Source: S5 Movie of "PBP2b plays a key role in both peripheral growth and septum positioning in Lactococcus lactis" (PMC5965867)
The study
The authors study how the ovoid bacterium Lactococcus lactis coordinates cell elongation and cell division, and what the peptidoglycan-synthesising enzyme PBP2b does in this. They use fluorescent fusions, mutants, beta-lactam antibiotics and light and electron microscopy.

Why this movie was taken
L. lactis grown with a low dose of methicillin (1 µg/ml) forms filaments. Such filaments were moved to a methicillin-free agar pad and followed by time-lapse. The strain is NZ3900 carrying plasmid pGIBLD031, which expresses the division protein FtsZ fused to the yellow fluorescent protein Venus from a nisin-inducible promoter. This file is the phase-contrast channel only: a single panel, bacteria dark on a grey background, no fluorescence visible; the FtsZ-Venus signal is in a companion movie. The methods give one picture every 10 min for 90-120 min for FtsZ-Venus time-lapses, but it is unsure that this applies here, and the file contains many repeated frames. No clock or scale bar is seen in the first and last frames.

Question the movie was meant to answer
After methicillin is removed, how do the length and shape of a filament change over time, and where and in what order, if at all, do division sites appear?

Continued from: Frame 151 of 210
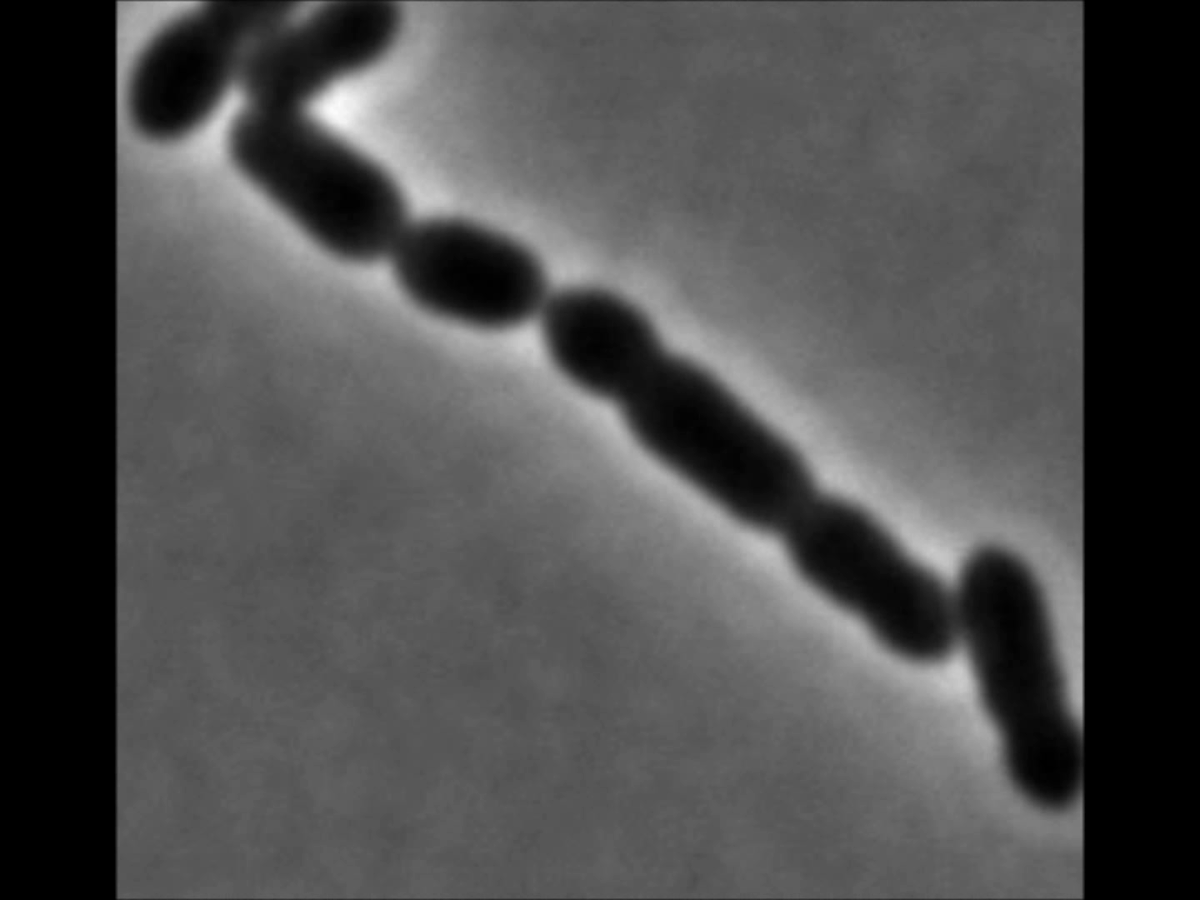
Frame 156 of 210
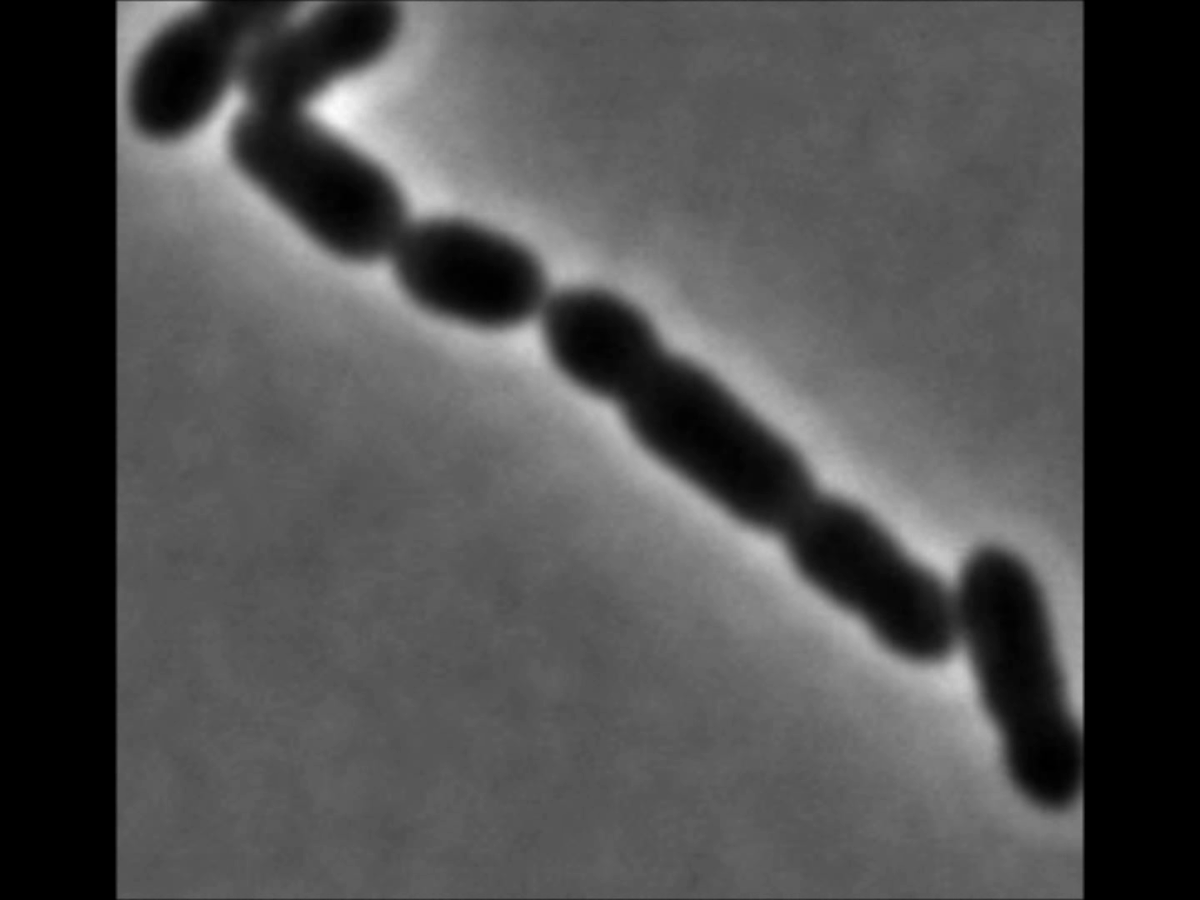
The chain has not visibly advanced: no cell has lengthened, no septum has deepened, and the polar cell still lies with its flank against its neighbour's pole. As in the earlier still stretches, this is most likely one exposure repeated, so it does not show that wall synthesis or cell separation has paused.

The straighter inner cell allows a useful comparison. The segments on either side of its first waist have similar lengths, but only the outer one carries a notch, while the middle one remains smooth-sided. Length alone therefore does not explain where constriction is visible, although an FtsZ ring or thin septum could already be present in the middle segment without showing in phase contrast. If that segment indents next, it was probably only later in the same programme; if it grows much longer without indenting, inherited or unevenly supplied division machinery becomes more likely.

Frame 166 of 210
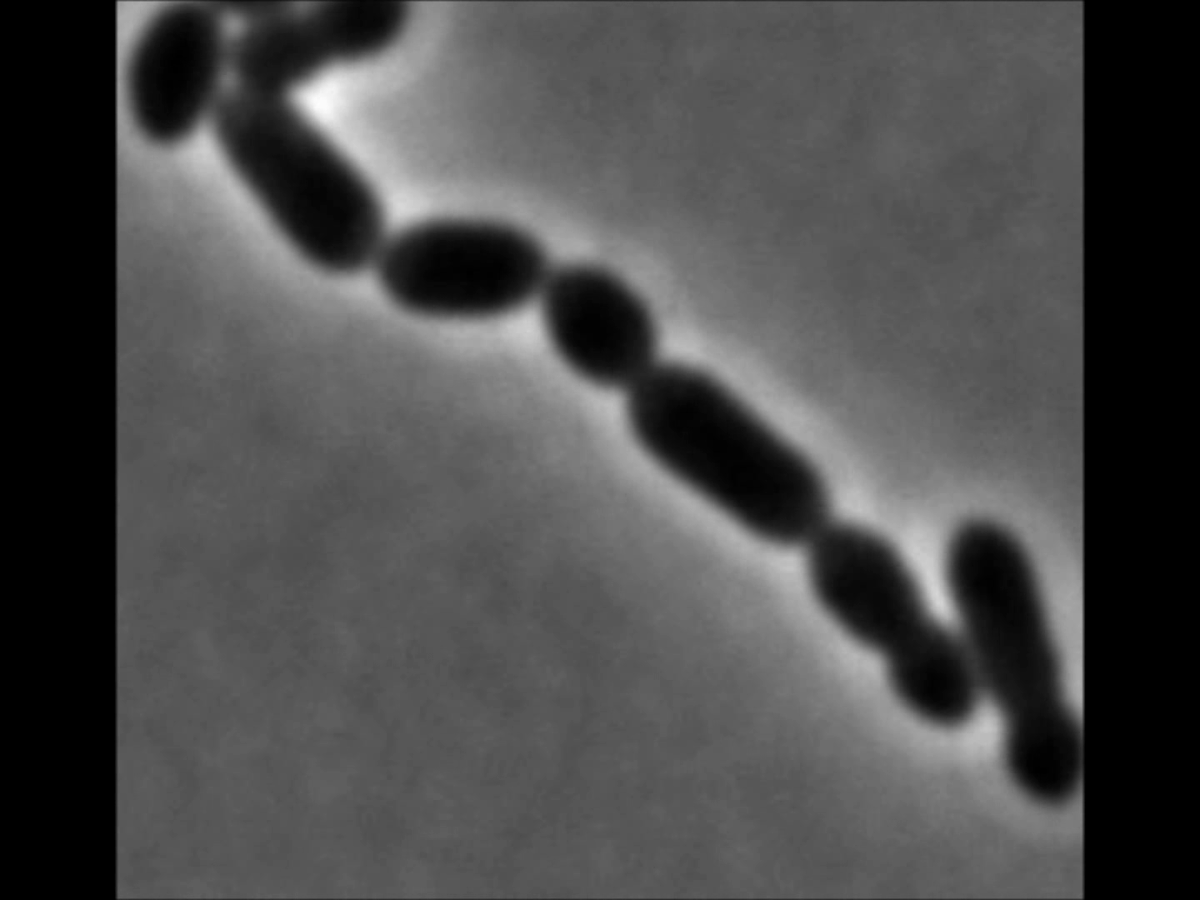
The straighter inner cell is finishing its second round of division while still elongating. The notch near the original midcell neck and the first waist have both narrowed from dark bridges to thin necks between rounded new poles, so septal synthesis and wall splitting have probably nearly isolated a short, ovoid daughter. The outer notch is deeper but still broad-bridged, and sits nearer the outer end, so daughters will be unequal. The folded outer part of the once-bent cell now shows a notch too, the counterpart of that outer site, so the two inner cells are subdividing in a broadly matching pattern. The middle segment lengthened by about 10% and remains smooth-sided, mildly favouring inherited or unevenly supplied division machinery, although one step cannot exclude a late or hidden septum.

The visible polar cell constricts further near its free pole, pinching off a rounded bead. Its flank contact with the neighbour has shifted far along its side, so their wall link has probably broken and the two cells are now sliding past each other. Elsewhere, links seem to persist: the once-bent cell's daughters rotate about their thin necks into a zigzag, consistent with growing cells buckling a flexible chain.

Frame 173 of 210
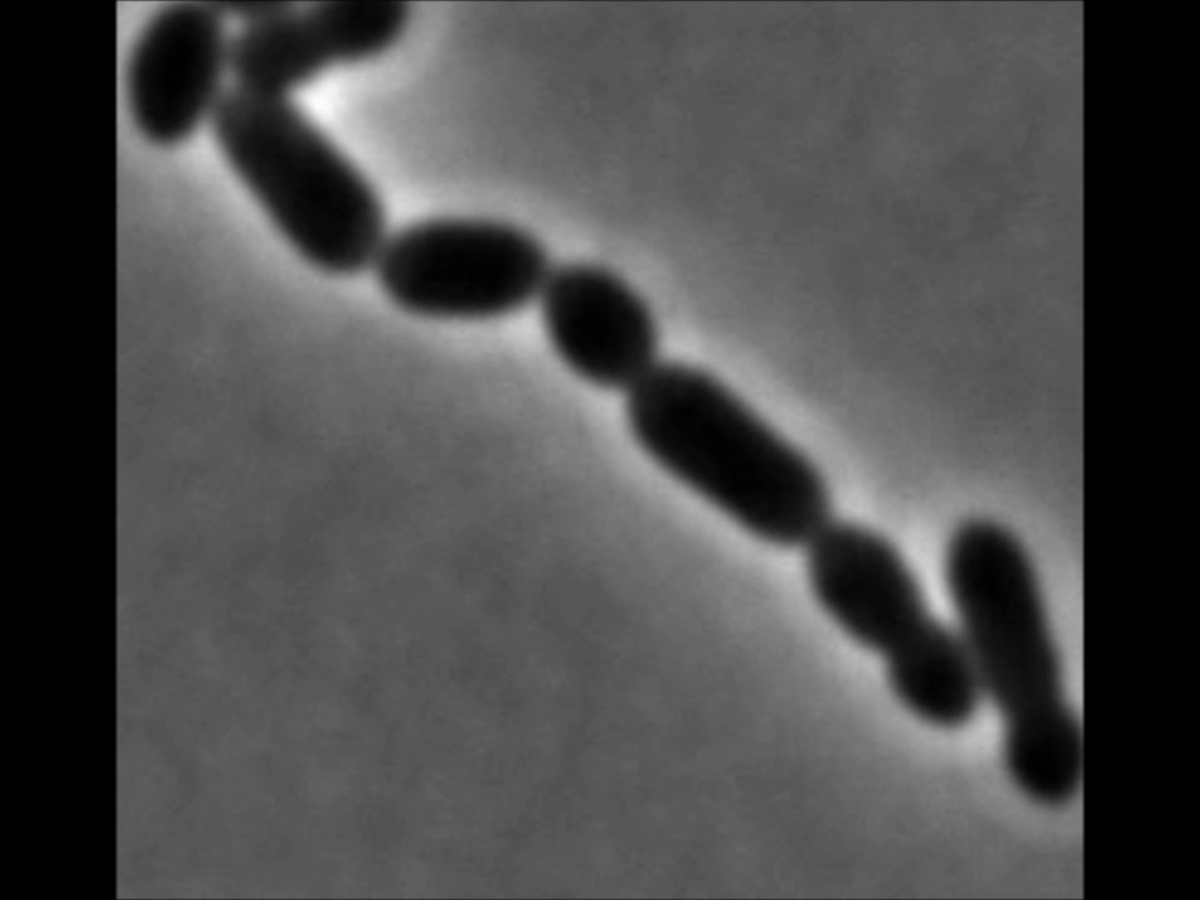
The chain has not visibly advanced: no cell has lengthened, no neck has thinned, and the polar cell has slid no further along its neighbour. As in the earlier still stretches, this is most likely one exposure repeated, so it does not show that wall synthesis or cell separation has paused.

The lineage already shows that recovery of shape is uneven. The short daughter next to the filament's original middle is about one and a half times longer than wide, close to a normal *L. lactis* ovoid, whereas the middle segment beside it is still a smooth rod about two and a half times longer than wide. Since both have kept nearly the filament's width, what restores the ovoid shape here is mainly how closely septa are spaced, not a change in girth. The middle segment probably needs at least one more septum, possibly already present but hidden in phase contrast.

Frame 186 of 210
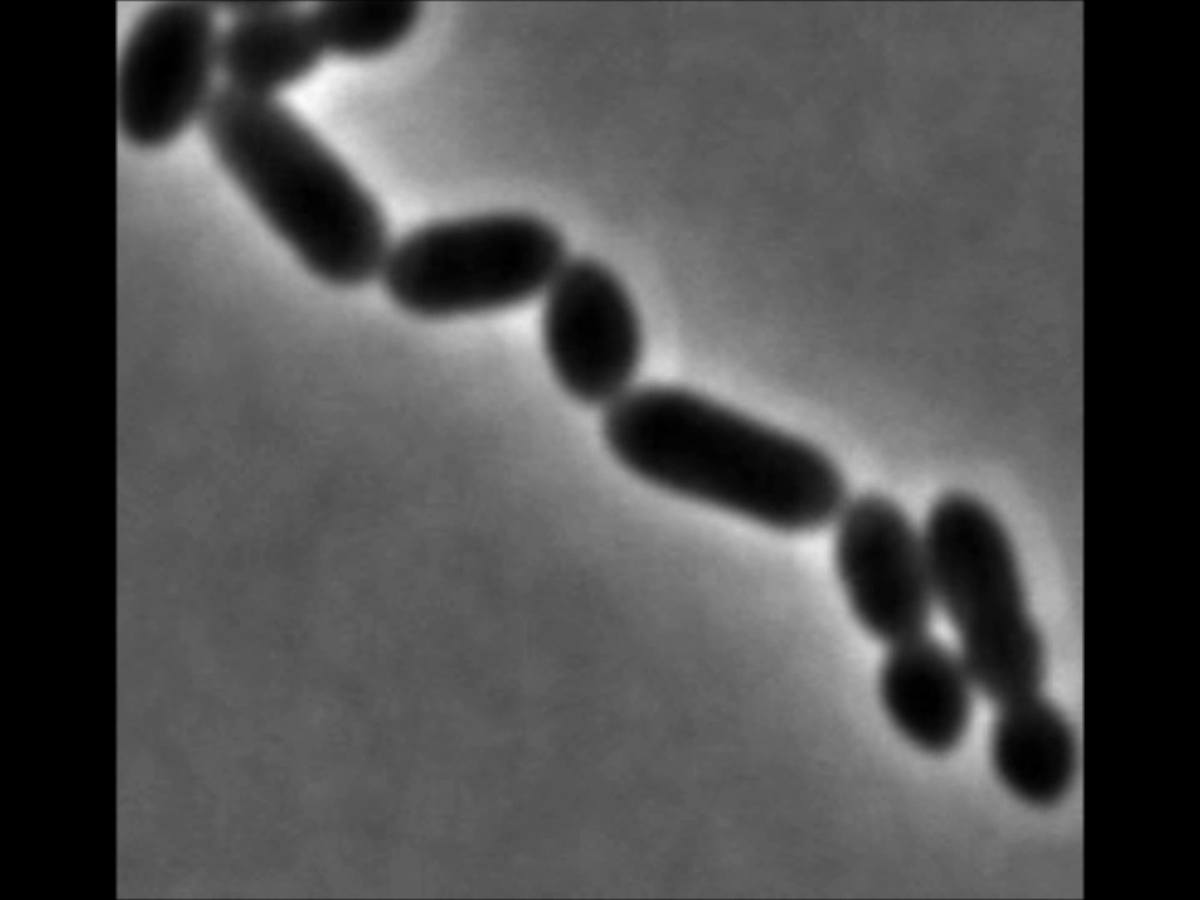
The straighter inner cell has carried its outer septum to a late stage, with wall splitting turning the broad dark bridge into a thin neck between rounded poles. This yields two unequal daughters, the shorter one at the outer end, as the off-centre notch predicted. The middle segment is now a telling contrast: it is about as long as those two daughters together, has lengthened by another 5-10%, and remains smooth-sided. Length alone therefore does not trigger visible constriction. The companion FtsZ-Venus movie suggests why: this stretch carried no band in its interior while the sites on either side did, and only now, in a faint and noisy picture, do two weak bands appear in it, roughly a quarter of the length from each end. Late arrival of FtsZ, rather than lasting lack of it, is the simplest reading.

The visible polar cell has nearly pinched off its terminal bead, and a slight bulge and indentation just behind the neck may mark another site, still tentative. In the folded end, a constriction between two daughters has also sharpened.

The chain has buckled further as cells pivot about their necks, consistent with elongation pushing on persistent wall hinges. The polar cell now lies alongside its former neighbour's daughters, supporting a broken link.

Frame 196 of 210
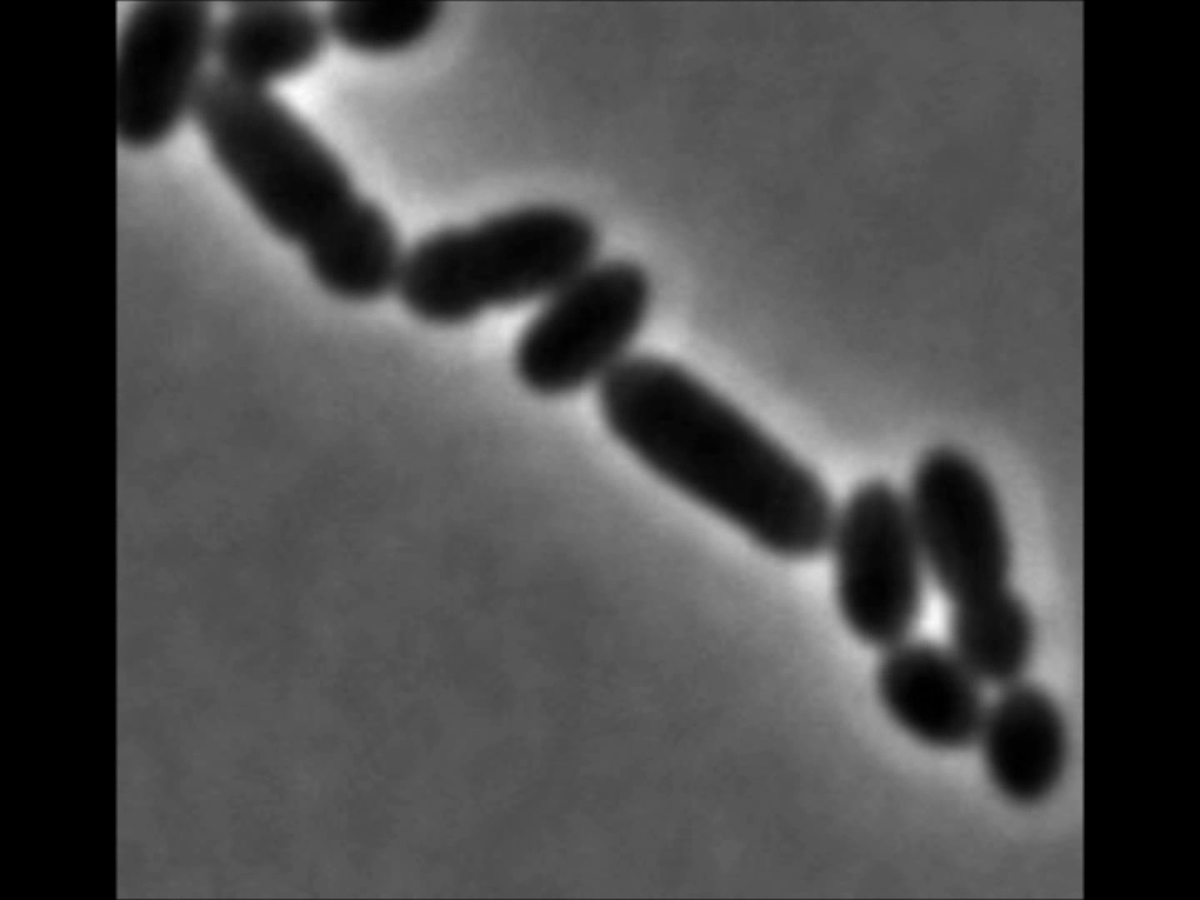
Both segments flanking the late site of the once-bent cell have now begun a further round of division. Sides that were smooth one exposure ago carry paired notches, off-centre toward their shared neck: about a third of the length from it in the longer segment, nearer 40% in the shorter. FtsZ was probably already placed there, with constriction showing only as wall growth and splitting indented the surface.

The visible polar cell's tentative second site is confirmed. It marks off a short segment behind the terminal bead, now an ovoid beyond a pale gap, so visible constriction here progressed inward from the free pole.

The straighter cell's middle segment lengthened another 10% without a clear notch, although a shorter segment now constricts. This again argues against length as the sole trigger; a hidden septum remains possible.

The short daughter elongated and swung strongly, so its flank now meets both neighbours' poles. Chain growth probably turned it on weakened or broken wall links.

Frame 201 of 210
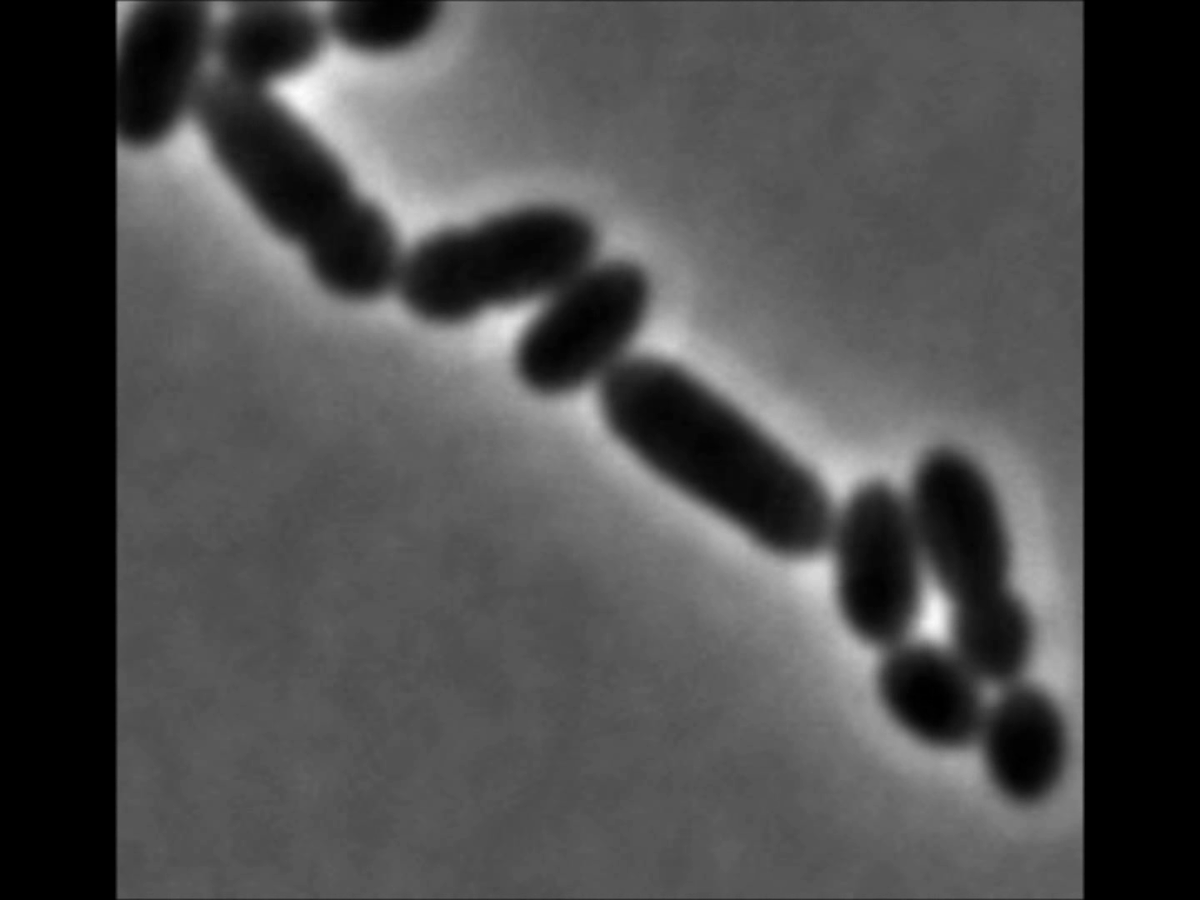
The chain has not visibly advanced: no cell has lengthened, no neck has narrowed, and the turned daughter still rests its flank against both neighbours' poles. As in the earlier still stretches, this is most likely one exposure repeated, so it does not show that wall synthesis or cell separation has paused.

The lineage now holds several stages of recovery side by side. The polar cell's terminal bead and the short outer daughter of the straighter inner cell are smooth ovoids about one and a half times longer than wide, near normal *L. lactis* shape. The once-bent cell's segments and the rest of the polar cell are still notched, with dark bridges that may or may not conceal closed septa. The middle segment remains a smooth rod about three times longer than wide. Reversal of filamentation is therefore well advanced but uneven, probably because division machinery becomes active at different times along the old filament. The companion FtsZ-Venus movie ends one exposure earlier, with two faint bands in that rod, so it is probably about to divide rather than unable to.

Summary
*L. lactis* lengthens by peripheral wall synthesis and divides by septal synthesis, both known to be organised around FtsZ. Methicillin probably blocked the septal enzyme more, as low doses do in pneumococcus (PMC6386697), leaving a filament eight to nine widths long. The file holds 14 exposures of 15 frames each; if these are 10 min apart, it spans about 130 min. The filament elongated first (frame 20, ~10 min), then showed three faint constrictions (34, ~20 min), definite by frame 46 (~30 min). These shaped four chained cells by frame 76 (~50 min). The two inner cells began constricting again, off-centre, at frames 91-109 (~60-70 min), before the polar cells. From about frame 121 (~80 min), new sites arose before older ones finished. Elongation continued throughout, roughly 8-12% per step, at nearly constant width. By frame 201 (~130 min), the lineage ranged from near-normal ovoids to one smooth rod, and the growing chain had buckled.

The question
The movie answers it largely. Length and shape are clear: the filament elongated while septa subdivided it, so cells became ovoid mainly through closer septa (frames 1, 50, 96, 201). Three first-round sites, at midcell and just under a fifth of the length from each pole, appeared within one exposure (34), and one outer site lagged slightly in depth, narrowing fully about one step late (46, 64, 76). Second-round sites were off-centre in both inner cells (91, 109), followed by uneven, overlapping constrictions (121-196). Phase contrast shows neither FtsZ nor septum closure, but the companion FtsZ-Venus movie of this filament has bands at the three first-round sites from the first exposure. Bands then appear at the second-round sites by about 20-30 min and at several third-round sites by about 50 min, each before a notch is visible there. The order of FtsZ bands therefore largely foretells the order of constriction. Near-synchrony may not be general: in two shorter filaments of another movie (S7), constrictions opened one after another. One end left the field, and without a drug-maintained control, recovery cannot be attributed strictly to methicillin removal.

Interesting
1. The inner cells' first new sites mirrored each other about the original midcell (91-109), and FtsZ-Venus marked both planes before the filament had separated into cells. This favours planes inherited from the filament over fresh midpoint selection. Later sites matched loosely in place, including an outer site in both cells, but differed in timing. Confidence is moderate to high for the pattern, low for what positions FtsZ. Imaging FtsZ-Venus with labelled nucleoids across many filaments would test whether chromosomes set it.

2. One middle segment stayed smooth-sided to about three widths long while shorter segments constricted (151-201). Visible constriction therefore needs more than length. FtsZ-Venus was absent from its interior while flanking sites were marked, and two weak bands appeared in it only late, so it probably received division machinery late. Confidence is high for the smooth outline, moderate for late FtsZ, because the last fluorescence pictures are faint. A brighter fusion, a membrane dye and fluorescent D-amino acids would settle this.

3. A later constriction in the once-bent cell, first visible at frame 121, matched the older waist in its sister by 136 and overtook it by 151, perhaps because scarce active septal enzyme is unevenly shared. Confidence is high for the timing, low for the cause. Tracking PBP2x with fluorescent penicillin or a fusion, and varying its expression, would test this.

